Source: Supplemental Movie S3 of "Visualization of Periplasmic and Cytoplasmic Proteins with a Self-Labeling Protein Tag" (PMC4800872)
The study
The authors test HaloTag, a protein tag that binds added dyes covalently, as a fluorescent label for proteins in the bacterium Escherichia coli. They fuse it to a periplasmic protein (DsbA) and to a cytoplasmic protease (ClpP), with GFP fusions for comparison.

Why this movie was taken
It is the live-cell recording of the ClpP fusion. The chromosomal clpP gene is replaced by clpP-Halo. Live cells were labelled with 0.5 µM TMR ligand (a red fluorescent dye that binds HaloTag), washed extensively and imaged on a bare coverslip by epifluorescence with a 100× objective. Single grayscale panel: brightness reports TMR bound to ClpP-Halo. Exposure 200 ms; 301 frames with a printed clock from 0 to 60 s, so about 0.2 s per frame. Scale bar (white, lower left) 1 µm.

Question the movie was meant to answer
How is the TMR-labelled ClpP-Halo signal distributed inside living cells, and does that distribution change over time?

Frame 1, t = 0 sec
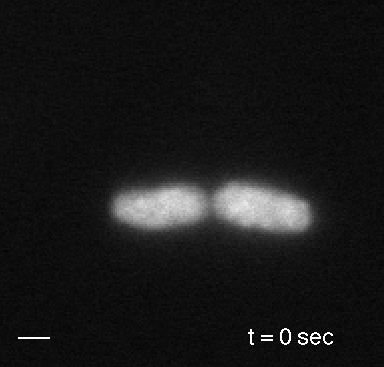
These are two live *Escherichia coli* whose ClpP, the proteolytic core of a cytoplasmic protease, carries HaloTag covalently bound to TMR. From other work, ClpP forms a barrel of two seven-subunit rings with its active sites sealed inside. The ATP-driven unfoldases ClpX and ClpA dock on its ends, unfold selected proteins and thread them in for degradation, so the protease serves the whole cytoplasm. Because each barrel can carry 14 tags, even a weak attraction between tags could glue barrels together: several fluorescent-protein fusions to ClpP form bright foci now attributed largely to such clustering. The movie asks whether ClpP-Halo spreads out or gathers, and whether that changes over a minute.

At the start, ClpP-Halo fills both cells, each about 3 µm long, with no dominant focus and no polar cap. The signal has no bright rim, as expected for a cytoplasmic rather than envelope protein. The mild mottling could be local differences in ClpP, partial exclusion by the nucleoid, or camera noise; one frame cannot tell. The similarly bright cells lie end to end, probably sisters late in or just after division, and the dark gap suggests their cytoplasms are already separate, though the membranes are unlabelled.

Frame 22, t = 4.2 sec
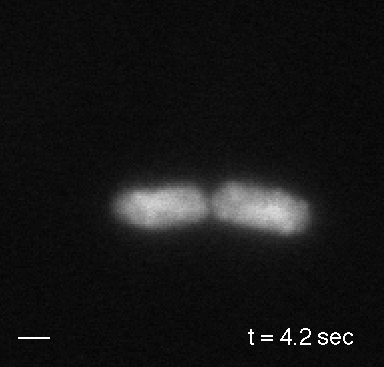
ClpP-Halo is mobile in both cells: over these four seconds the protein remains spread through the cytoplasm, but the places where it is momentarily richest keep changing. In the cell on the right, the balance shifts toward the outer half by about 1.4 s, is centred on mid-cell again at 3.6 s, and lies in the outer half once more at 4.2 s. The other cell is richest in its outer half from about 1 to 2.4 s and in its neighbour-facing half at 3.6 s, largely independently of its neighbour. These patches span many pixels, so camera noise alone is unlikely, and a fixed nucleoid pattern cannot explain the shifting part of the signal. One small spot behaves differently: it recurs in most frames on the left-hand cell's flank near the outer pole, perhaps a pocket where barrels are more often found.

Random diffusion fits the irregular, back-and-forth movement. With perhaps only a few hundred multiply labelled barrels per cell, chance crowding could produce it. Small mobile clusters are also possible, as is slight rocking on the bare coverslip. No dominant focus forms. Both cells dim by about 15%, probably TMR bleaching, since protein loss would hardly show in four seconds.

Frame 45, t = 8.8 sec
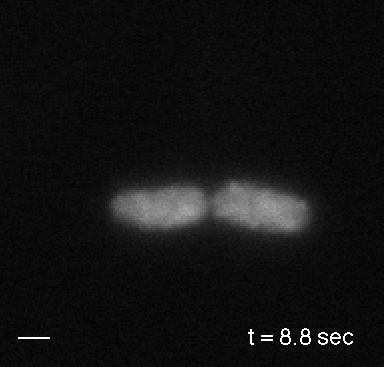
ClpP-Halo keeps mixing through both cytoplasms without settling into a lasting focus. At 5 s, the cell on the right shows two compact spots, one toward its neighbour and one near its outer pole. The first has dispersed by 5.8 s, while the outer-pole corner is faintly enriched again in several later frames, perhaps because larger complexes linger in nucleoid-poor space there. By 8 s the same cell is richest in the half facing its neighbour, and at 8.8 s both cells look more even.

A freely diffusing barrel should blur during a 200 ms exposure, so the compact spots may be slower complexes, small clusters or chance overlaps. If barrels do stick together, most of the visible signal is not held in stable clusters.

Both cells have now dimmed clearly and about equally. TMR bleaching remains the likeliest cause: the covalent bond makes dye release unlikely, and nothing suggests rapid ClpP loss.

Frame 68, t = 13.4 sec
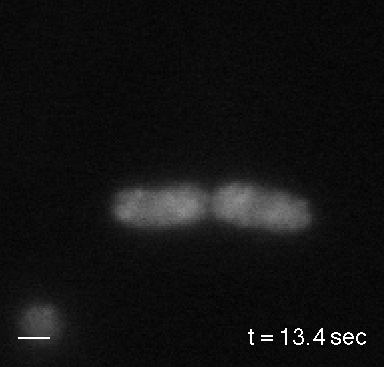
ClpP-Halo is still redistributing through both cytoplasms, and most of its dense patches do not outlast a second. In the cell on the right, a compact patch lies near mid-cell at 9.6 s, the signal is nearly even at 10.4 s, and a sharper spot beside the neighbour-facing pole at 11.2 s has largely dispersed by 11.8 s. The other cell is richest around its middle at 11.8 s but paler there by 13.4 s, so the bulk of the protein follows no fixed nucleoid pattern. A small spot on that cell's flank near the outer pole is the exception: it shows in about three of every four frames at nearly the same place, far more often than at most other points along the cell edge. A slow complex may linger there, or a nucleoid-poor pocket may be visited again and again.

A third labelled body, probably an unattached bacterium, enters from about 12.8 s. Its round, blurred outline, just over 1 µm across, fits a cell seen end-on or above focus, so its dimness says little about its ClpP content. The attached cells have lost over 40% of their signal together, consistent with bleaching.

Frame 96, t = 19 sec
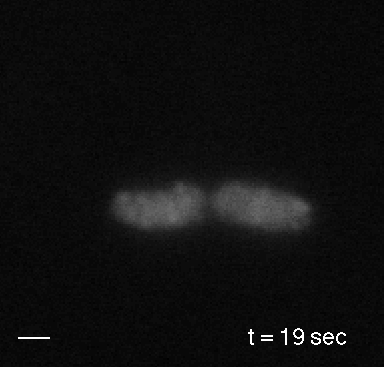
ClpP-Halo keeps being reshuffled by diffusion, with no sign of gathering into a dominant focus. In the cell on the left, two compact spots, one near each end, stand out at 14.4 s, and the protein is almost even by 15.2 s. Spots return near its outer pole at 16.2 and 18 s. The flank site near that pole empties from about 15.0 to 15.4 s but is marked again in most frames from 15.6 s, at the same place. It therefore looks like a preferred site that barrels leave and reoccupy, although one complex moving in and out of focus would look similar. In the other cell, a spot beside the neighbour-facing pole at 17.2 s is gone by 18 s. Repeated sightings near the ends hint that larger complexes meet less nucleoid there, but the sample is small.

The unattached body moves about 8 µm across the field in roughly 3 s and has left by about 17.5 s. It elongates as it passes, as a tilting rod would, which supports its being a bacterium. Its speed is irregular, about 2.5 µm/s on average. Travel that far in one general direction is too directed for diffusion and slow for typical *E. coli* swimming, so fluid probably carries it.

Both attached cells are dimmer again, as bleaching predicts.

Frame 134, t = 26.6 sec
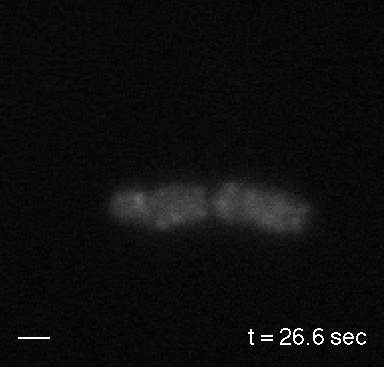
ClpP-Halo still mixes through most of each cytoplasm, but some of it now lingers at particular sites. In the right-hand cell, one corner of the outer pole is enriched in each view from 20.2 to 25.4 s and is weak at 26.6 s. In the left-hand cell, a bright patch gathers near the outer pole at about 23.6–24 s. As that pole empties and becomes the palest part of the cell at 25.4 s, a compact spot just inward stays in place from 24.2 s through 26.6 s, wandering by only about 0.1 µm. A barrel diffusing freely would leave within a fraction of a second, so this is probably a slow or held complex. Successive visitors could look alike but are less likely in so unbroken a run.

The rest moves readily: the same outer pole goes from rich to pale and regains some signal within about 2.5 s, although slight tilting of that end could contribute. From other work, proteins diffuse more slowly at *E. coli* poles than at the cell centre [PMC9374337], which may help explain why spots dwell near the ends.

Both cells keep dimming together. As bleaching leaves fewer fluorescent barrels, chance unevenness should become relatively stronger, so patchier signal need not mean new clustering.

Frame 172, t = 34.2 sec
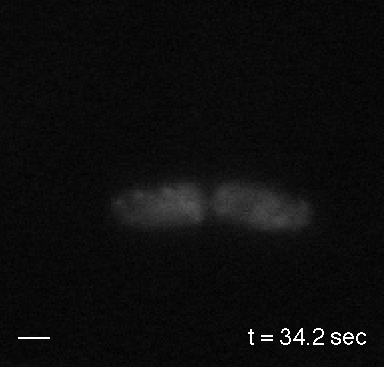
ClpP-Halo still exchanges between the halves of each cell, though an imbalance can last a few seconds. In the right-hand cell the signal is spread along most of the length at 30.4 s, is weighted to the outer half from about 31.2 to 33.4 s, most strongly at 33 s, and is even again by 34.2 s. Over the movie so far the imbalances typically decay in about a second, which for a 3 µm cell implies diffusion near 1 µm²/s. That suits a large tagged barrel: from other work, a complex of about 320 kDa moves at about 3 µm²/s [PMC9374337], and the tagged barrel is over twice as heavy. A few hundred independently moving barrels would sometimes become this lopsided by chance, so brighter clusters are possible but not required. The left-hand cell is weighted toward its neighbour at about the same time, so slight rocking of the pair may add to the effect.

The outer-pole corner of the right-hand cell is marked from about 26.8 to 30 s, fades around 30.4–31.2 s and returns at 31.6 s, which favours repeated occupation over one trapped complex. In the left-hand cell, the spot just inward of the outer pole persists until about 27.6 s, and from about 28.6 s the nearby flank site is marked in almost every frame. Barrels evidently favour that site, or a slow complex stays near it.

Both cells keep dimming, consistent with bleaching.

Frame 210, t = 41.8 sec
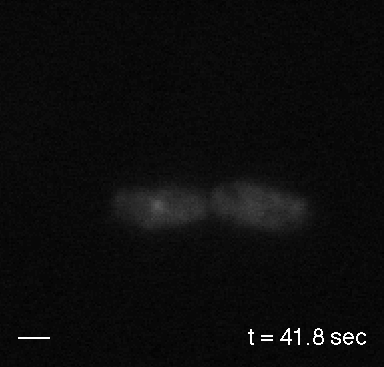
ClpP-Halo remains mostly diffuse and mobile, but the left-hand cell now shows a compact spot near mid-cell. The spot is about 0.4 µm across, close to the optical limit, and develops from a broad enrichment at 40.6 s, visible at 41.6 s and sharpest at 41.8 s. A barrel diffusing near 1 µm²/s would wander almost 1 µm during one exposure and blur, so this is probably a complex that has slowed and is in focus, alongside a faster, diffuse majority. It need not be a cluster: in the same study's fixed cells, where nothing moves, the authors identify diffraction-limited spots as individual ClpP oligomers. A chance overlap remains possible, and so short a sighting cannot show that it lasts.

The same cell's flank site near the outer pole empties at about 36 s, when a spot sits at the pole itself, but is bright again at the same place from 38.8 to 40 s. It is therefore a recurrently occupied site, though not a steady anchor. In the right-hand cell, a small flank spot near the outer pole at 36.8 s is lost by 38 s, a compact patch fills a corner of that pole at about 38.8–39 s, and several patches at 39.2 and 40.6 s give way to a more even signal by 41.8 s. Both cells are slightly dimmer, as bleaching predicts.

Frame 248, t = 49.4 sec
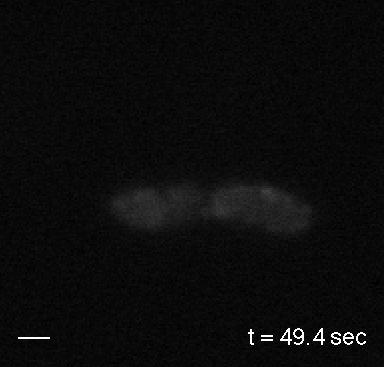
Most ClpP-Halo is still diffuse and mobile, but a small part of it is held in place in the cell on the right. A compact spot sits on one flank near mid-cell in nearly every frame from 42.4 to about 47.2 s, fading briefly around 44 s and wandering by only about 0.1 µm, and is gone by 49.4 s. Repeated chance visits are unlikely to give so continuous a signal. A slow complex, perhaps a single barrel or a small cluster, was probably confined there, possibly between nucleoid and membrane, though neither is labelled. Its loss could mean release, movement out of focus or bleaching. Another compact spot appears at 49 s on the opposite flank, just beyond mid-cell, and is still there at 49.4 s. It lies about 1 µm from the first, so it could be a different complex or the same one after it had moved.

The rest keeps moving: the same cell shows a patch in its outer half and a spot at its outer pole at 44.4 s, both soon redistributed. In the left-hand cell, the flank site near the outer pole is occupied again in most frames from 43.8 to 46.6 s, and another spot near the outer end at 48.2 s gives way by 49.4 s to a broadly richer outer half. Slight further dimming fits bleaching.

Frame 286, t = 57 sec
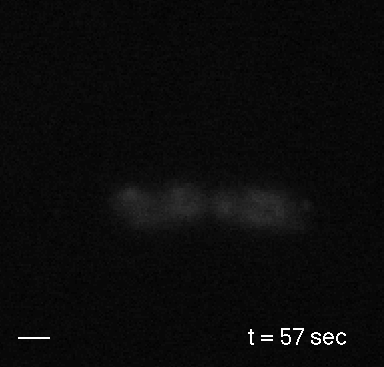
ClpP-Halo is still exchanging along the length of both cells, and after nearly a minute it has not gathered into a dominant focus. In the right-hand cell, the richest region is the outer half at 52 s, the neighbour-facing half by 54.4 and 55.8 s, and the middle at 57 s, the speed of travel seen earlier. The flank spot just beyond mid-cell stays in place until about 50.2 s and is gone by 50.6 s, a stay of just over a second.

That cell's outer-pole tip is marked in nearly every frame of this interval and holds an isolated spot at about 56.2–57 s while the rest of the pole is pale. A slow complex probably dwells at that tip, or the tip is occupied repeatedly. It is not a growing deposit, because the spot stays small while the surrounding protein comes and goes.

The left-hand cell goes from nearly even at 53.2 s to two patches around a paler middle at 57 s, one of them at the flank site near the outer pole that has been marked throughout. Only about 14% of the starting TMR signal remains, so chance placement of few bright barrels could produce this arrangement, and it need not reflect segregated nucleoids or new clustering.

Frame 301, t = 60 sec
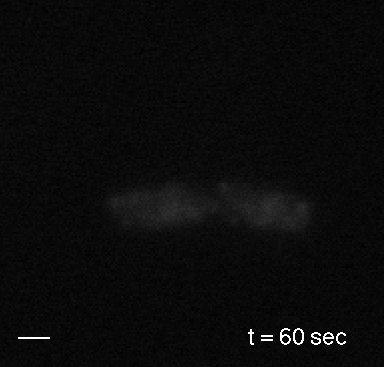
ClpP-Halo ends the minute as it began, spread through both cytoplasms and still moving, with no dominant focus. In the right-hand cell, the outer pole that was nearly empty at 57 s has refilled by 57.6 s. ClpP-Halo is concentrated in one corner there in a compact patch at 59 s that has largely dispersed by 59.6 s, so this was a brief visit and not a polar deposit. The small spot at the pole's tip is harder to see against the refilled pole but is still marked in most frames.

A small spot on one flank beside the neighbour-facing pole is also persistent, showing in nearly every frame from 58 to 60 s within roughly 0.3–0.4 µm. It is probably a slow complex or small cluster, though successive visitors remain possible.

In the left-hand cell, the pale middle fills within about a second, which argues against segregated nucleoids as its cause. Together, the movie supports mostly diffuse, mobile ClpP plus a minor slower part. It also shows a few weakly favoured sites near the cell edge: averaged over successive quarter-minutes, the left-hand cell's outer flank and pole and the right-hand cell's outer tip are enriched each time. The overall dimming, to about 13% of the start, fits TMR bleaching. The movie cannot show whether the tagged protease is active.

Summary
ClpP is the barrel-shaped core of a cytoplasmic protease. From other work, ClpX or ClpA unfolds proteins and feeds them in, so a freely moving barrel can meet its partners and substrates throughout the cell. In these two *E. coli*, probably recent sisters, ClpP-Halo fills both cytoplasms at 0 s and remains mostly diffuse to 60 s. Its dense regions keep shifting: the right-hand cell is weighted to its outer half by 1.4 s, centred at 3.6 s and outer-weighted again at 4.2 s, and its outer pole empties at 57 s and refills by 57.6 s. Imbalances typically decay in about a second, which fits random diffusion near 1 µm²/s. Some compact spots last longer: just inside the left-hand cell's outer pole at 24.2–27.6 s, on the right-hand cell's flank at 42.4–47.2 s, and beside its neighbour-facing pole at 58–60 s. A few edge sites are reoccupied throughout, most clearly the left-hand cell's flank near its outer pole. Both cells dim together to about 13%, steeply at first, as TMR bleaching predicts. A probable unattached bacterium drifts through from about 12.8 s.

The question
ClpP-Halo is spread through the cytoplasm, without a dominant focus, polar cap or bright rim. Its local distribution changes within about a second, but its overall pattern does not: it neither gathers nor settles over the minute. The movie answers this clearly for the bulk of the signal in these two cells. The frame at 0 s shows the diffuse pattern best; 13.4, 26.6 and 49.4 s show different arrangements, and 60 s shows no final focus. It also shows that a minor part is slower or site-preferring, but not what that part is, because bleaching makes late frames sparse and noisy and several barrels visiting one place can look like one. It cannot show ClpP activity or whether other cells behave alike.

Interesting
First, ClpP-Halo sometimes becomes markedly lopsided, as in the right-hand cell from 31.2 to 33.4 s. A few hundred independently moving barrels would do this occasionally by chance, and the swings grow as bleaching leaves fewer bright ones, so clusters are not needed to explain it. Cell rocking could add to it. I am fairly sure of the fluctuation and moderately sure of the cause. Number-and-brightness analysis on firmly immobilized cells, with a fixed-cell control, would test it.

Second, the lasting spots and reoccupied sites could be barrels held by partners or substrates, or pockets beside the nucleoid where diffusion is slower. In the study's fixed cells the authors identify single spots as individual ClpP oligomers, so a spot here may be one slowed barrel and need not be a cluster. I am fairly confident that the sites recur and have low confidence in why. Sparse labelling, single-particle tracking with a nucleoid stain, and *clpX* or *clpA* deletions would help.

Third, the two cells fluctuate almost independently across a persistent pale gap, suggesting separate cytoplasms. This is likely but unproven; repeatedly bleaching one cell and watching its neighbour for loss would test it.

